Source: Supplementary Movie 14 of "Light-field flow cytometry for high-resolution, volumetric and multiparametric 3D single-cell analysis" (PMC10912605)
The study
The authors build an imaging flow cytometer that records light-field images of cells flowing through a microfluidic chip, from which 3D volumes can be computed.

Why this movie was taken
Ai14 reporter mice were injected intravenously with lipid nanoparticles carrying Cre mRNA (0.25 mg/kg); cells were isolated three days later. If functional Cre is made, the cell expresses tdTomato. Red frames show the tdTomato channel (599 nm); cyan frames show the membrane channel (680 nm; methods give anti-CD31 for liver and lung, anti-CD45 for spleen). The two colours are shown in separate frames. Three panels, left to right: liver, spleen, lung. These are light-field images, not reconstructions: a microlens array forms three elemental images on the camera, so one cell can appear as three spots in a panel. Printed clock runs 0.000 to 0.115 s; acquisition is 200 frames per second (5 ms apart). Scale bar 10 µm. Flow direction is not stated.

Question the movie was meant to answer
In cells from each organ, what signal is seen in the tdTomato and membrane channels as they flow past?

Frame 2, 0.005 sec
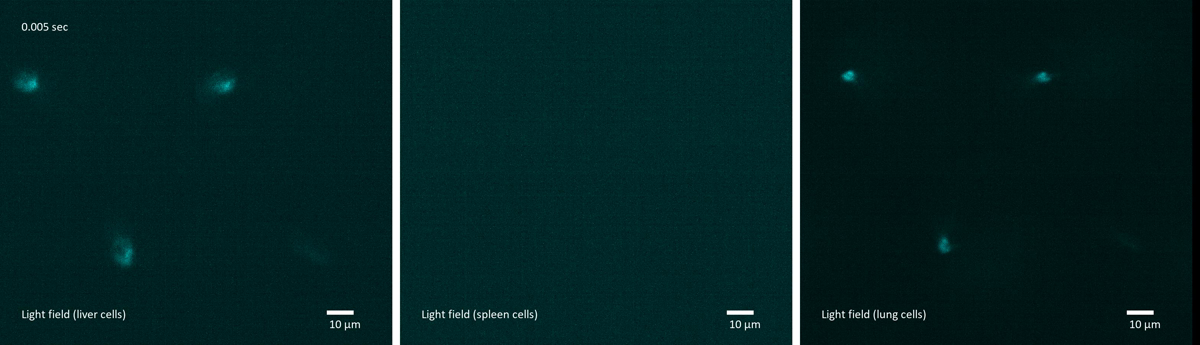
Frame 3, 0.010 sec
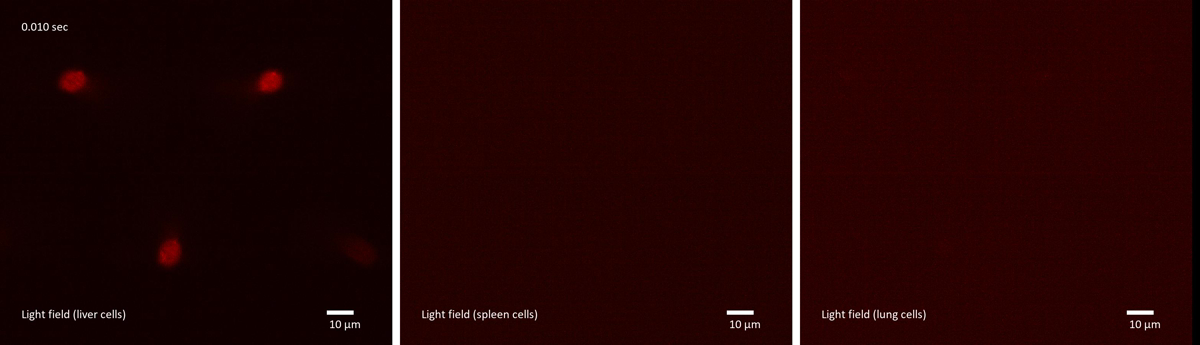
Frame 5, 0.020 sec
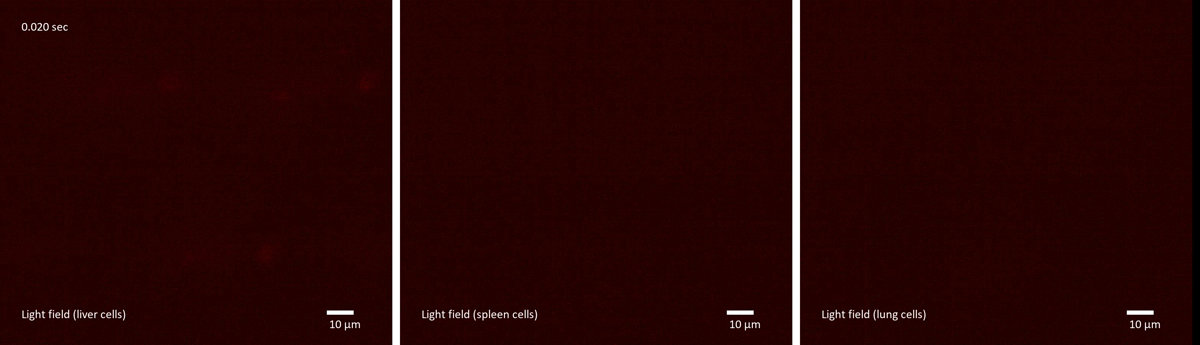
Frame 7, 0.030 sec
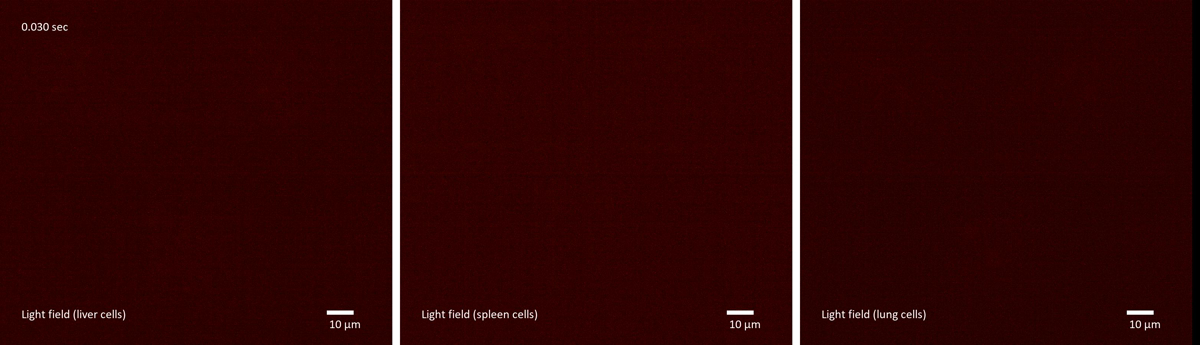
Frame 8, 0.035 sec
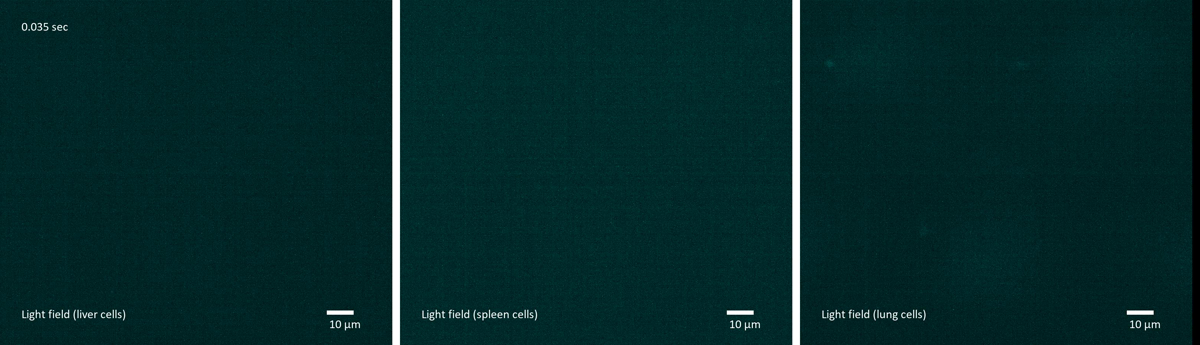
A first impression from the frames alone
Cell speed seems to follow depth, which gives a way to test who is truly reporter-negative. Seen, roughly measured from the contact sheets: matched cells with wider spacing between their views move more slowly. The liver cell near 5 mm/s has the narrowest spacing, the spleen object near 4.5 mm/s is intermediate, and the cells near 3.3-3.6 mm/s have the widest. Known: in light-field optics view spacing encodes depth, and laminar flow is slower near the walls. Inference: depth predicts how far a cell should move in 5 ms. The brighter lung cells at 0.085 and 0.105 s have wide spacing, so they should have moved only about 17-20 µm and still lain near the place where the first liver cell was readily seen. Their missing tdTomato would then be a stronger negative than my notes allowed. The same rule tests the 0.120 to 0.125 s lung match from my summary (33 µm step), which should have unusually narrow spacing. Few cells and coarse measurements make this provisional.

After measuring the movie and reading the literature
Depth tracks cell speed, but not across recordings
In eight liver and spleen cells, depth in the channel tracked how fast the cell was carried, as ordinary channel flow predicts, but the rule failed when carried over to the lung recording, so it cannot show that the bright lung cells truly lack the reporter.

What could not be tested comes first: there are no raw data, no beads from the same session, and no known wall position. The test the lung claim needs, predicting where lung cells go next, was run and came out against it.

Each cell throws three images, and the spacing between them reports depth (Fig. 1). The first reader saw wider-spaced cells moving more slowly and wanted to use this to judge whether bright lung cells lack tdTomato.

The relation is there in eight matched liver and spleen cells. As spacing widened from 179 to 200 pixels, speed fell from 5.0 to 1.8 mm/s (rho -0.93, p=0.0009; spleen alone -0.90, n=5). Lateral position did not matter. Forward one-frame matches outnumber backward ten to none, though one forward match is spurious and two-frame matching in liver gave two backward. Beads repeat the trend in six pairs, one or two perhaps accidental. HeLa does not reach significance, and blood and spleen membrane movies gave no tracks.

The likely cause, inferred, is ordinary: in a channel 30 µm deep and 500 µm wide flow is slower near floor and ceiling. A parabola of that depth fits roughly, but single-cell predictions miss by up to 12 pixels.

The transfer to lung fails. Spacing gives depth relative to focus, and recordings differ: near spacing 200, beads move 81-86 pixels and a spleen cell 24. The only lung candidate pair, at 0.120-0.125 s, should have been narrow; it is wide (193-196) and moved 85 pixels. Thirteen lung objects should have reappeared 10 ms away at liver/spleen speeds; only one of 14 tests was positive, and that hit was not specific. The control scan succeeded in 3 of 3 liver and 3 of 5 spleen tests, but these are only 3 of 5 distinct cells, so this is moderate evidence. Faster lung flow is favoured; non-consecutive frames remain possible.

For the two lung cells at 0.085 and 0.105 s, no displaced red appears before or after (at most 2.9). At lung speed they would lie at dim edges, where liver cell A kept about 12 of 95. A reporter as bright as liver A's should have been noticed; a dimmer one need not be. The faint red on their old positions does not move and also occurs from red to cyan: frame carry-over, mechanism untested.

Fig. 6 already shows a negative lung endothelial cell and 11.39% positive. The Reporting Summary adds only intensity and defocus exclusions; the Supplementary Information was unavailable. Nearest opened paper is the source itself; what is left as new is a per-recording flow calibration.

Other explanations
1. Chance pairing: one-frame matches 10 forward (9 plausible) to 0 backward in liver and spleen; likely for 1-2 of 6 bead pairs. About 4% as the whole explanation.
2. Distance from the stream's side edge: no relation with lateral position, n=8. About 3%.
3. Pooled recordings or pumping drift within a panel: spleen alone still gives -0.90, but n=5, so drift is not excluded. About 8% as cause of the trend. Different pumping between recordings is the likely reason the rule does not transfer: near s 200, beads move 81-86 px, spleen 24, HeLa 30-37.
4. Lung 25-26 are two different cells: about 20%. Then (a) goes and only (b) remains.
5. Faint red on the lung cells in frames 19 and 23 is weak tdTomato: it sits on the old membrane position and the same ghost occurs in the reverse colour order. Carry-over about 90%; sensor lag versus light-gating tail untested.

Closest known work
PMC10912605 (source, opened) is nearest: it has parallax depth and a shallow focused channel but, in the parts read, does not link depth to speed or predict a cell's next position. What is left as new is only that link, in 8 cells and 6 bead pairs. PMC8872737 (opened by keyword): 3D imaging flow cytometer guarding against order errors from trapping or disrupted laminar flow; no speed-versus-depth measurement in the passage found. PMC13351718 (opened by keyword): Fourier light-field cytometry deconvolution; no hits for velocity, laminar or parabolic. PMC9099138 (opened by keyword): blood microflow velocity review; no hits for light-field, parabolic or defocus. Openings only: PMC12390468 (depth-encoded velocimetry review), PMC7698501 (particle speed in an imaging flow cytometer), PMC4926118 (holographic 3D tracking in a channel). Slower flow near walls is textbook knowledge.

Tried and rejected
First bead run used the wrong magnification; redone at 454/392. Bead rows at the other wavelengths: 3 forward against 4 backward and 3 against 1, uninformative. Movies 7 and 5: no usable tracks. HeLa: cells large and clipped; not significant. Lung red signal in frames 3, 7, 19, 23, 27 rejected as zero-step ghost. A slow spleen cell (s 206, frames 20-22-24) was only weakly recovered, 3.7 and 2.6 at about 20 px per 5 ms, and was not counted; spleen 34 to 36 was not recovered. Tests of the lung negative in the red frames before and after frames 18 and 22: at most 1.3 before and 2.9 after, but these positions fall at dim field edges if lung moves about 80 px.

